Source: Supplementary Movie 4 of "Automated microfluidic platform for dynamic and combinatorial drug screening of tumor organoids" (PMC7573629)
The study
The authors build an automated microfluidic device with 200 small wells for 3D cultures in gel. A second, valve-based device delivers fluids to the wells on a programmed schedule while a microscope images the cultures.

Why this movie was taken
It is one of several time lapses of different 3D cultures on the platform. It shows cells from normal (non-diseased) human colon tissue. By the methods, colonic organoids were split into single cells, embedded in Matrigel and supplied with colonic organoid growth medium; no drug treatment is mentioned. Single panel, greyscale, apparently phase contrast with a 10× objective; no fluorescent marker. The paper gives general imaging intervals of 2-4 h. The printed counter runs from 0 to 280 over 71 frames, about 4 units per frame; no unit is printed, but hours fit the stated interval. A white scale bar is visible in the last frame, but its length is not given for this movie.

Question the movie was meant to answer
What happens to the size, shape and arrangement of normal human colonic cells and cell groups during culture on the platform?

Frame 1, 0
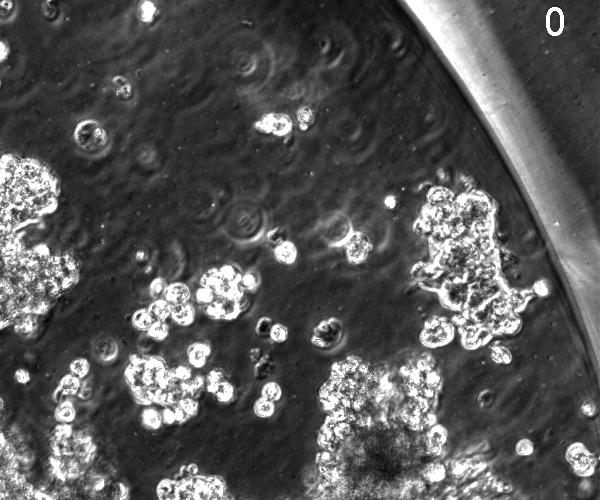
The system is normal human colonic epithelium growing in Matrigel inside one well of the device, whose curved wall borders the culture. In the colon, stem cells at the crypt base divide under Wnt and EGF signals, while their daughters differentiate into absorptive and secretory cells. From other organoid work, Matrigel supplies laminin-rich matrix that epithelial cells bind through integrins, and growth medium replaces the niche signals. A surviving stem or progenitor cell can then divide, join its daughters through E-cadherin junctions, polarise and pump fluid inward, forming a hollow cyst. The movie tests how far these cells follow that course on the platform, with no drug mentioned.

At the start the population is mixed. Rounded single cells and pairs lie among loose, grape-like clusters whose individual cells still bulge separately, so their junctions are probably not yet drawn tight. Much larger lobed masses are also present, so dissociation was probably incomplete, or cells clumped again before the gel set. The dark middle of the largest mass could be dead cells or simply thickness, which phase contrast cannot separate. Some dark, shrunken bodies among the single cells may be dying after dissociation. I see no clear lumen bounded by an epithelial wall; the faint ringed discs are cells out of focus at other gel depths.

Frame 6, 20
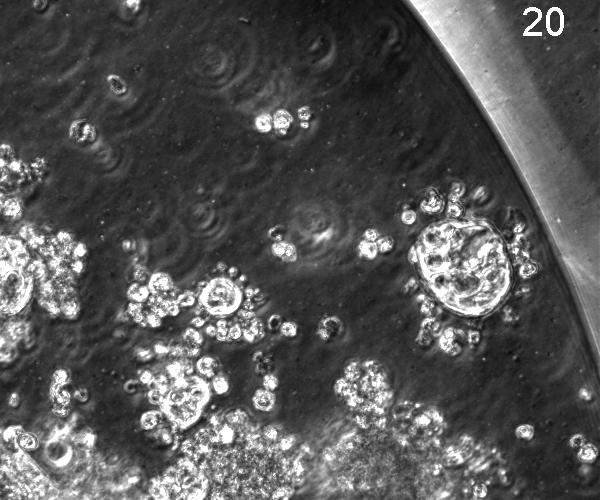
The epithelium is sorting itself: cells that adhere well draw together into smooth, rounded bodies, and others are left outside. The small grape-like cluster near the middle of the culture merges into a smooth oval by clock 8 and a thick-walled ring with loose cells around it by 12. The cluster below it does the same in part: a smooth round body forms at its base by 12-16, then looks lumpy again at 20. The lobed mass beside the well wall stays knobbly until 8, gains a smooth edge on one side at 12, then closes into an oval and rounds up by 20.

The rounded body is more compact than the original mass, so this is reorganisation rather than net growth. E-cadherin junctions and actomyosin tension probably drive it. The excluded cells may be dying or poorly adhesive; phase contrast cannot tell. Pale and dark compartments inside suggest early lumens, but folded cell layers would look similar.

Sorting is uneven: the cluster beside the small ring remains grape-like, and most isolated cells and pairs have barely enlarged, so contact with enough viable neighbours probably matters.

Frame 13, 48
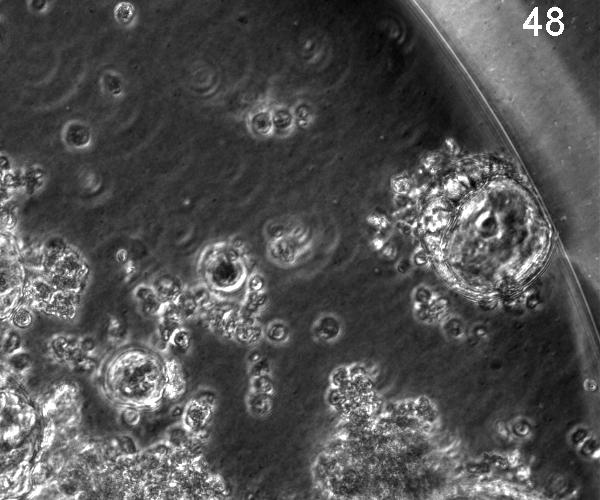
Cyst formation is spreading, and the cysts already closed are beginning to enlarge. Below the first small ring, the round body in the lumpy cluster shows a clear wall at 24-28, looks folded and irregular at 32, then is a round, walled ring from 36 that is slightly larger at 48. The dip could be a brief loss of luminal fluid through immature junctions followed by refilling, or rotation and continued rearrangement. Under the granular mass, the smooth rim of a much larger cyst shows at 28-32, disappears, and returns at 48, by withdrawal or a change of focus.

The body beside the well wall also widens modestly and reaches the wall, while excluded cells pile up mostly on its other side. Fluid secretion into a lumen would enlarge a cyst quickly; in human intestinal organoids, stimulated swelling depends on chloride and is blocked by CFTR inhibitors (PMC5101536). Proliferation may add wall cells, but I see no identifiable division. The dark, granular centres fit lumens containing shed cells, though solid cores remain possible.

Isolated cells and several granular clusters form no cysts, so the response remains selective; their altered brightness is probably mainly focus.

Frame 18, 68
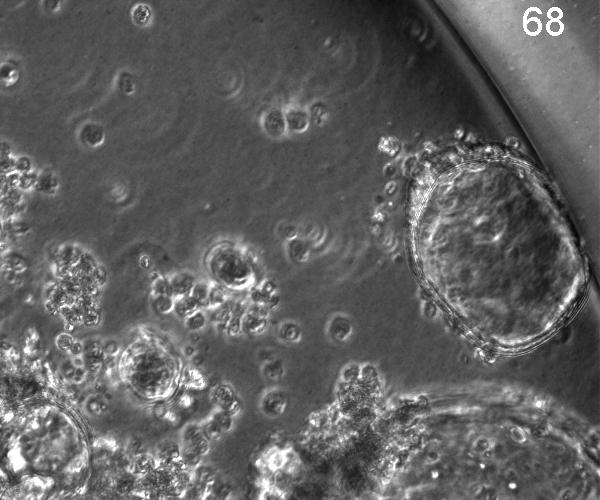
The largest cysts are now inflating. The body beside the well wall changes only modestly in size until 64, but its rim clears into a distinct epithelial wall around a more open interior. Its projected area then grows about 1.7-fold by 68, too fast for cell division alone. Fluid most likely entered the lumen osmotically after ion secretion, stretching the existing epithelium; a focal change could exaggerate the jump, but nearby single cells keep their size. A round body changes position inside from 48 to 64, probably a shed cell in fluid or cyst rotation, making a solid core unlikely here.

The second, larger cyst beneath the granular mass enlarges more gradually, its rim advancing from 52 onward and crowding the loose material aside. A cyst near the lower left also expands.

The two small rings barely grow and isolated cells stay static, so neither sealing nor survival alone ensures inflation; more secreting cells may help.

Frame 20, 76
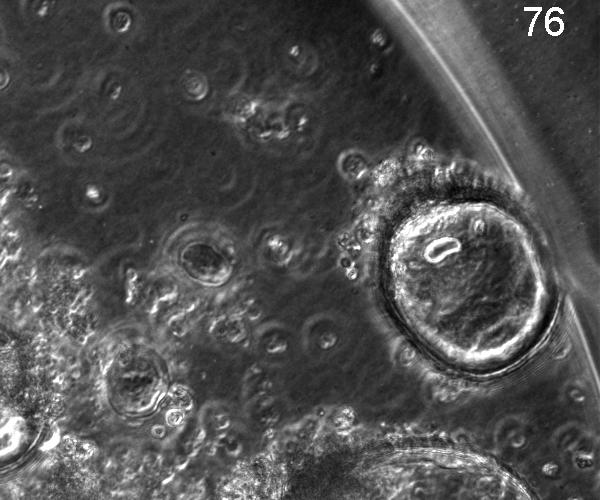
The fast inflation has paused, and one large cyst appears to retreat. The cyst beside the well wall keeps nearly the same outer size and becomes rounder, losing its angular corner by 72. Wall tension has probably come closer to balancing luminal pressure, with secretion offset by leakage or absorption. Elongated bodies show inside it at 72 and a bright curved one at 76, probably shed cells or debris, though folds in the wall are possible. The heavy rim and seemingly smaller interior at 76 come from a focal change, not a thickened epithelium.

The larger cyst below pulls back between 68 and 72, and its attached granular mass moves with it. Nearby isolated cells hardly move, so this is not just field drift. Partial deflation through leaky junctions or a small rupture would explain it, but so would bodily displacement, because most of the cyst lies out of view.

The small rings still barely grow, and no new cyst is evident among the loose clusters.

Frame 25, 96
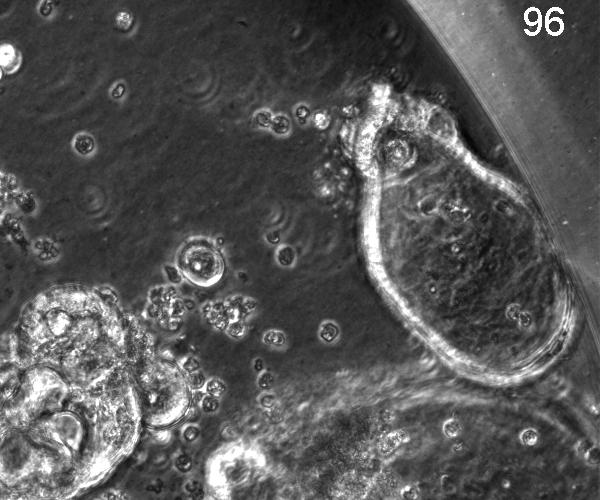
The cyst beside the well wall buckles, then inflates rapidly again and lengthens. At 80 its epithelium dents inward on one side; by 84 the cyst is a narrow teardrop, and by 88 it is taut. Its projected area does not fall along the way: it rises slightly to 84, then by nearly two-fifths by 88. The dent could record a brief loss of pressure through strained junctions, but no collapse is visible; local contraction or rotation of an uneven cyst would also serve. Renewed secretion probably drives the fast step. The tapered end points into the attached granular mass. At 96 that mass resolves into smooth-edged epithelium holding a rounded body, with a small vesicle on the neck, so much of it is organised tissue rather than loose excluded cells. Adhesion there, with confinement by the well wall and neighbouring cyst, may direct expansion. The bright luminal body fragments by 92, favouring shed material over a wall fold.

The larger lower cyst advances again from 80, so its earlier retreat was temporary.

A deeper focal change at 96 reveals a folded, multilobed body at the lower left, not necessarily newly formed. The second small ring now lies against its flank, still with single cells at its outer side. Isolated cells remain small and rounded.

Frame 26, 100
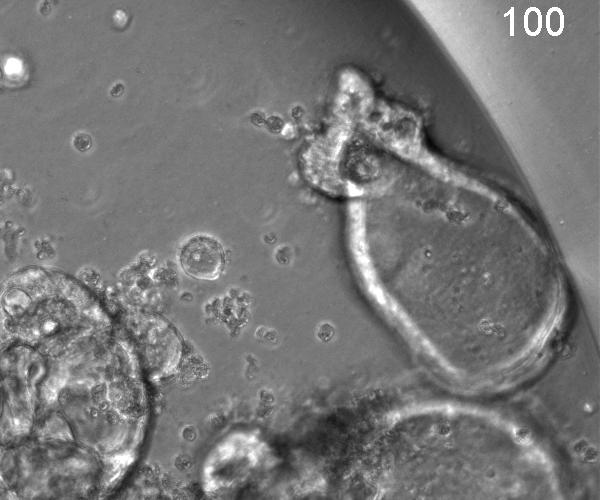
The large epithelial bodies are now moving bodily and pulling on or pushing their surroundings, rather than simply inflating. The cyst beside the well wall stays taut, but its neck swings away from that wall. A bright cell in the nearby row is displaced as the neck advances, while distant single cells barely move, so drift is not the cause. The attached tissue is clearer as smooth lobes, one around a dark cavity, and the vesicle on the neck, already visible at 96, sits in a pouch beside a second small ring. The optics also changed, so the extra detail need not be new growth.

The multilobed body at the lower left extends upward, carrying the small ring on its flank and the adjacent cell cluster with it. Partitions between its compartments have shifted, which fits fluid filling and rotation of joined cysts, though fusion is not shown.

The lower cyst's rim looks more curved and leaves outside a cell it previously bordered. This could be another partial deflation or a different optical section. The isolated cells still show no growth.

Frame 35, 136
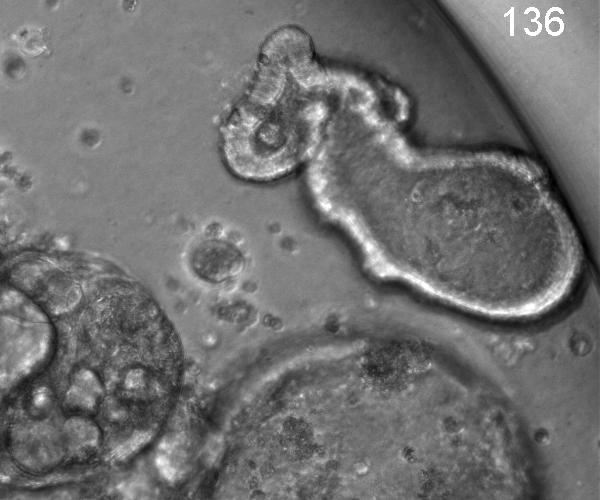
The epithelium is changing from simple inflation to folding. The cyst beside the well wall rounds up and stays taut to 112, then a waist forms at 124 and deepens by 136, separating a broad neck from a bulb while its wall turns wavy. Falling luminal pressure would slacken the wall, and local actomyosin contraction or growing wall area could buckle it; crypt-like budding is possible, but no marker shows cell identity. The attached tissue becomes distinct thick-walled lobes around a cavity, confirming organised epithelium.

The lower cyst crumples at 104, refills by 120 and keeps advancing. The wall cyst's facing edge retreats ahead of it, probably pushed through the gel.

The multilobed body collapses between 104 and 112, then re-expands by 136 with bright internal compartments, probably separate lumens. The small ring on its flank rides down with it as a bright dome and ends blurred between it and the lower cyst. The central ring enlarges slightly, with loose cells close around it; isolated cells still do not grow.

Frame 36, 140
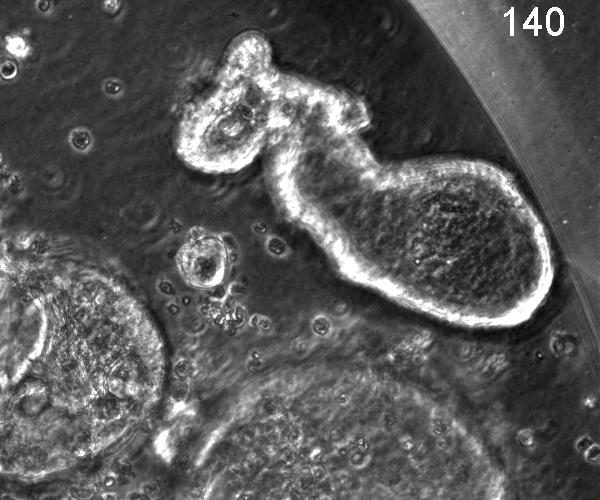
The wall cyst's epithelium has pulled taut again. The ripples along its lower side smooth out while the waist stays put, so part of the waviness I read as folding was probably slack from low luminal pressure, and only the waist looks like a lasting shape change. Measured against the nearby single cells, the neck end moves farther from the bulb than the bulb itself shifts, so the cyst lengthens slightly. Renewed fluid filling, guided by the narrowed waist, would explain both. The attached lobes travel with the neck, and the one with a cavity flattens from round to oval, probably from traction or rotation.

The lower cyst's upper rim retreats as the wall cyst's facing side bulges back toward it. This fits partial deflation relieving pressure through the gel, although focus also changed.

The changed phase contrast accounts for the brighter walls and the faded compartments in the multilobed body. Isolated cells, now sharper, are still small and single.

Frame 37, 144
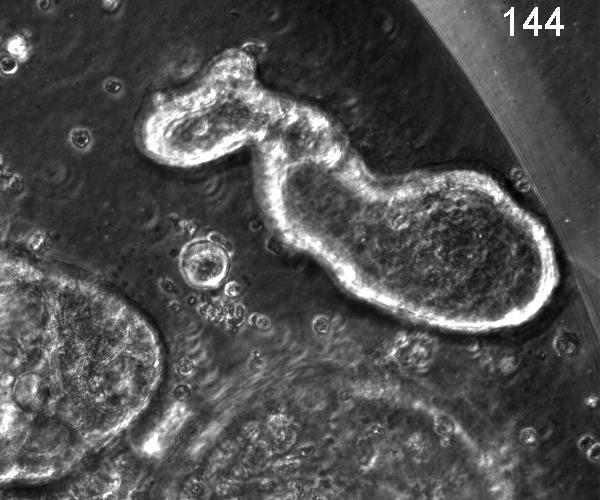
The epithelium attached to the neck is being remodelled faster than the main cyst. Its cavity-bearing lobe stretches outward to become markedly longer and narrower, while the upper lobe shortens and the protruding side pouch draws into a smooth contour with the neck. Tension along the shared epithelium probably pulls these parts into line; luminal filling or rotation could contribute. A thin septum now separates the neck's lumen from the pouch region, so the two may be distinct cavities, though a tilted fold would look the same and no opening between them is evident.

The main cyst stays taut and keeps its waist, but its neck widens sideways until its wall meets a previously free single cell, supporting continued filling. The central ring becomes rounder without clear enlargement, consistent with higher wall tension.

The multilobed body's upper shoulder flattens and retreats, suggesting partial deflation or rotation; focus alone could explain its lost internal wall. The lower cyst's rim is too blurred to judge, and distant single cells stay put.

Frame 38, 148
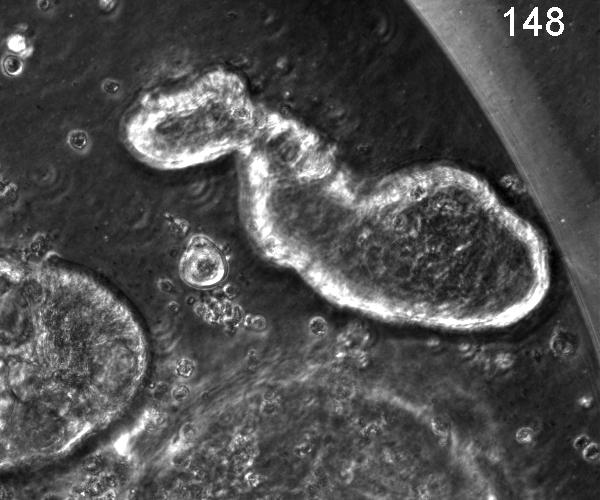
The epithelium attached to the neck is closing into a more separate compartment. Its upper lobe, which projected outward at 144, is drawn back into a compact bean around the elongated cavity, and a cleft now marks off this lobe from the neck. Tissue tension or actomyosin contraction probably pulls it in; rotation would also shorten the projection. The side pouch loses its smooth contour and becomes lumpy, and the thin septum is no longer clear, so that septum may have been a tilted fold.

The main cyst stays taut. Its neck moves outward, but single cells beside it move nearly as far and the bulb follows at a shorter distance, so the cyst lengthens by only a few per cent and the gel is carried along. The waist moves with it.

The central ring becomes a teardrop, with small bodies under a smooth outline at its tip. It has perhaps incorporated the cell attached there, although overlap or a local bulge is possible.

The multilobed body's edge retreats. The bright sliver beside it, probably the small ring now squeezed between it and the lower cyst, follows, so partial deflation or rotation is likelier than focus alone. Most isolated cells remain unchanged.

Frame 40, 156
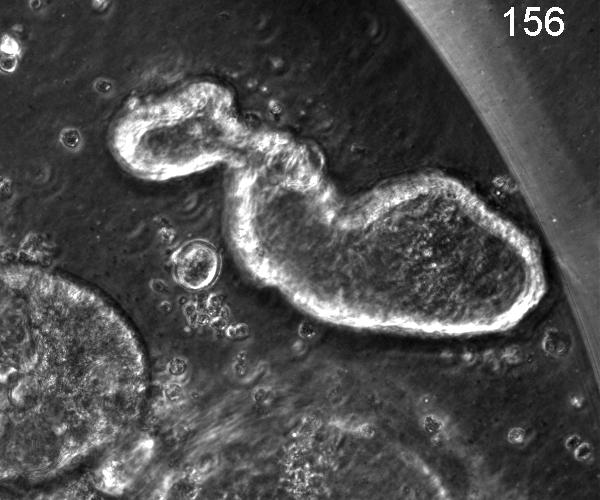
The two neighbouring cysts are changing in opposite directions. The lower cyst shrinks back steadily: its rim withdraws past single cells that hardly move, so one that lay at its edge now sits outside. Partial deflation through leaky junctions or a small tear is likely, though the rim is blurred. The taut wall cyst shifts toward the space given up, nudging a nearby single cell, while its neck and attached lobe still advance slightly away from the bulb. This fits stored pressure relaxing through the gel.

The attached lobe now joins the neck through a stretched bridge. The side pouch rounds into a small vesicle at 152 and is folded over again by 156; the septum likewise returns briefly, favouring a fold that turns through focus over a fixed partition.

The central ring rounds up without growing, and its tip becomes a small bump farther around the rim. Rotation is therefore likelier than incorporation of the attached cell.

The multilobed body bulges outward again, pushing ahead of it the bright sliver that is probably the squeezed small ring, while its partition shifts and fades, from rotation, focus or merging lumens.

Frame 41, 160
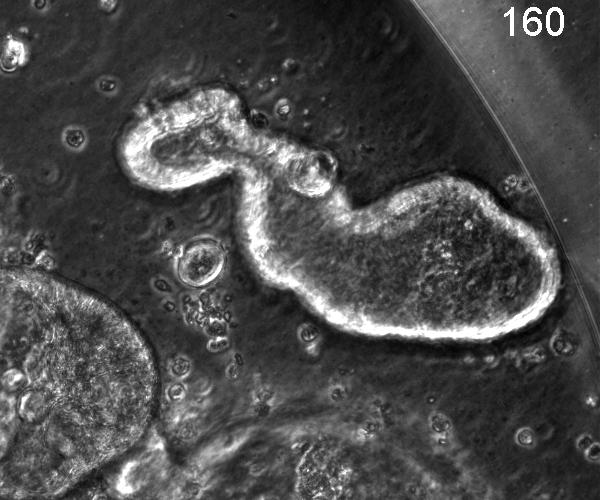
The long run of elongation has stopped. The wall cyst, from attached lobe to bulb tip, now shifts toward the well wall, and the single cells around it shift the same way, those beneath the bulb even farther. The cyst keeps its end-to-end length, the bulb stays full and the waist persists, so this is displacement of gel and cyst together, or a changed viewing depth, rather than retraction or emptying. The lobe's cavity narrows within a thick wall, and a dim path through the bridge hints at a lumen shared with the neck, although focus has sharpened. The side pouch rounds into a vesicle again, so it is probably a persistent small compartment that turns or refills.

The multilobed body keeps bulging, narrowing the gap to nearby single cells, which fits continued filling. Round bodies now show inside it, either lumens or shed cells. The lower cyst's blurred rim may be retreating further.

The central ring does not clearly grow, but the loose cells below it rearrange, perhaps passively as the gel strains. Isolated cells remain small.

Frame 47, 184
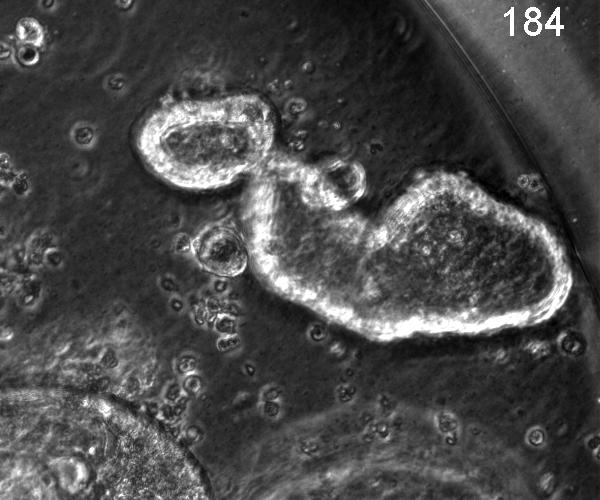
The wall cyst is dividing into more distinct compartments without clear net inflation. Its bulb barely moves against nearby single cells, but the notch at the waist sharpens, mostly by 180-184, and a faint line starts across the lumen there. Actomyosin tension or epithelial crowding probably deepens the fold; the line may be a tilted fold rather than a septum. The attached lobe draws slightly closer and rounds around a closed-looking cavity, with its bridge pinched narrow. The side pouch protrudes as a full ring by 180, strengthening the case for a persistent, fluid-filled vesicle.

The multilobed body reverses its bulging: its upper edge drops sharply between 164 and 168, then sinks slowly to 184, exposing loose cells. Its side facing the lower cyst advances meanwhile, so displacement or rotation accompanies any deflation. The lower cyst's rim stays too blurred to interpret.

The central ring moves against the neck by about 172, carrying its attached cell, probably through gel strain or adhesion; no fusion is evident. Most isolated cells stay small.

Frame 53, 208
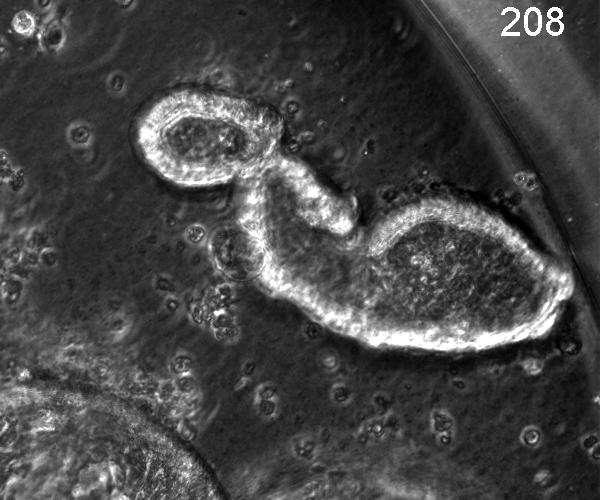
The wall cyst's bulb is moving sideways and partly deflating, or at least changing shape, while its epithelium thickens. From about 196, and fastest after 200, its upper wall sinks inward roughly one and a half times as far as the lower wall advances, past single cells that hardly move. Much of the change is therefore displacement, and the bulb narrows by only about a tenth. The far end tapers to a point, and the sunken wall becomes a thicker, smoother band. Cells relaxing to a taller columnar shape as pressure falls would do this, though a tilted view would also thicken the wall. The waist's upper fold remains hooked inward, but the faint line never completes a septum, so the lumens probably still connect.

The side pouch collapses, shows a curved rim briefly at 204, then flattens into a rod along the neck, consistent with leaking and refilling or with turning. The central ring dims and slides across the neck's edge, probably at another depth rather than fusing.

The multilobed body widens modestly after 200. The lower cyst's rim fades, from retreat or focus. One cell pair separates without growing; other single cells stay small.

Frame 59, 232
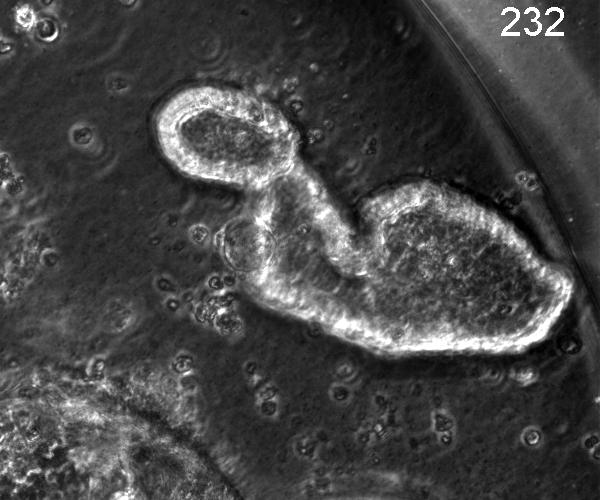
The wall cyst is folding at its waist while its bulb regains its width. Between 208 and about 220 the neck's thick upper wall closes against the bulb's wall, forming one deep V of epithelium that juts well into the lumen; afterwards it deepens little. What I called the collapsed side pouch therefore now reads, at least mostly, as this neck wall.

The whole bulb first sinks a little further, to about 216. Its upper shoulder then bulges outward and toward the neck, past cells that barely move, and by 232 the bulb is as wide as before it narrowed. Its wall stays thick and faintly cross-striped, as tall columnar cells would appear, so refilling has not stretched it thin. The attached lobe is drawn toward the bulb, closing the angle like a hinge; actomyosin tension at the fold, or growing wall area buckling in confinement, would explain this. Faint strands cross beneath the fold but never persist, so the compartments probably still communicate.

The central ring comes to overlap the neck's edge. The multilobed body's rim is too blurred to judge, and isolated cells remain small.

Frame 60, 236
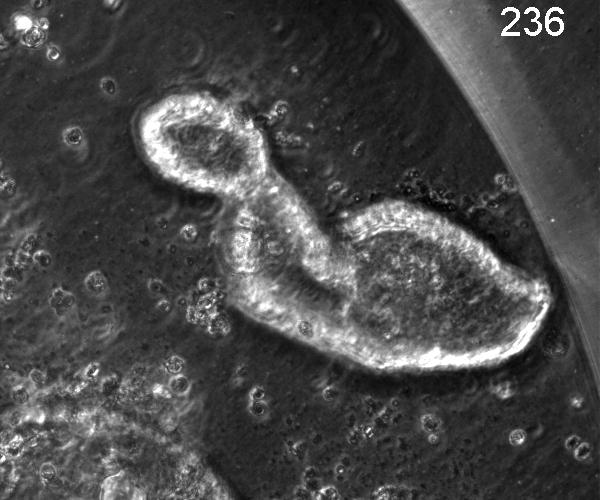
The wall cyst is shifting sideways and pivoting rather than emptying. The upper wall of its bulb drops back, reversing the shoulder's recent outward bulge and leaving a row of loose cells outside. The lower wall advances by nearly as much, and now overlaps a single cell that lay just beyond it and has itself hardly moved. Because the bulb's width barely changes, deflation can explain little of this. Gel relaxation or tension along the epithelium probably moves it, perhaps into space given up by the lower cyst, whose rim is too blurred to confirm a retreat. The viewing depth jumps at the same moment and blurs the central ring, so a new section through a tilted cyst could exaggerate the shift.

The outer notch becomes shallower as the shoulder drops, while a thin strand runs from the fold almost to the opposite wall. The fold may be nearly closing the passage, but mucus or a tilted fold would look alike, and earlier strands faded. The attached lobe shortens around a smaller cavity, from fluid loss, contraction or rotation. Isolated cells remain small.

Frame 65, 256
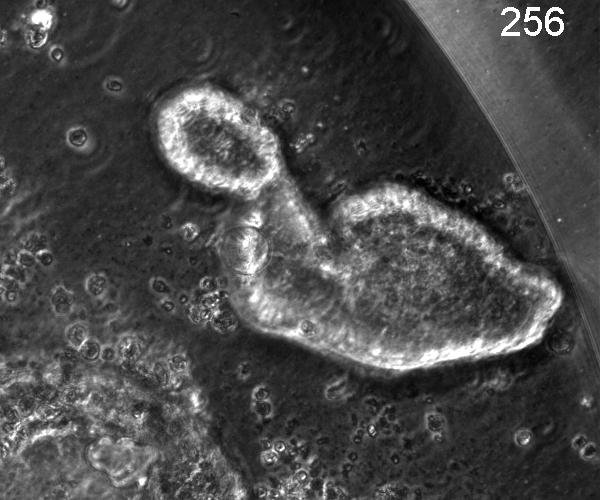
The wall cyst's bulb is enlarging again, gradually, while the fold at its waist relaxes. The upper shoulder rises from about 240 to 256, reversing its drop at 236, while the lower wall holds position against nearby single cells, so this time the bulb truly widens, by about a tenth. Its far tip becomes blunter and edges outward by 252. Renewed fluid secretion probably drives this, but the wall stays thick and cross-striped, so added epithelial cells could contribute.

The thick tongue of neck wall thins and shortens to a small V, and the strand beyond it fades. The passage therefore probably never closed as I suggested at 236, though the fold may have turned out of focus. The attached lobe keeps swinging toward the bulb and steepens around a smaller cavity, so the hinge still tightens externally, perhaps through epithelial tension.

In the lower-left multilobed body, an internal lobed structure moves upward, mostly by 248, as the outer rim advances slightly; rotation or filling would fit. The central ring sharpens without growing and now lies over the neck's wall with its own outline intact, so overlap at another depth is likelier than fusion. Isolated cells remain small.

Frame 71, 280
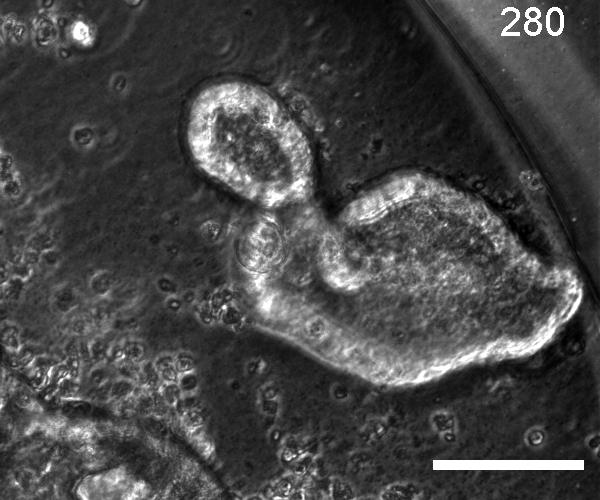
The wall cyst keeps enlarging while its fold deepens again, so its epithelial area is probably growing as well as its lumen filling. The bulb's upper and lower walls move apart gradually, widening it by about an eighth, while nearby single cells hardly move in that direction. Its upper wall stays thick with a crisp inner border, as a columnar epithelium with aligned apical surfaces would look. Proliferation would explain wall growth without thinning, but I see no identifiable division.

The tongue of neck wall thickens from 260 and hooks into the lumen by 272-280, so the relaxation I reported at 256 was temporary or partly focal. The attached lobe swings toward the bulb, narrowing the outer notch; epithelial tension or buckling could do both. The passage beneath still looks open.

The multilobed body's rim, clear from 264, sinks slowly, suggesting partial deflation or displacement, and many loose cells show above it. The central ring follows the neck without fusing. Isolated cells end small, so growth and folding remained confined to cohesive epithelium.

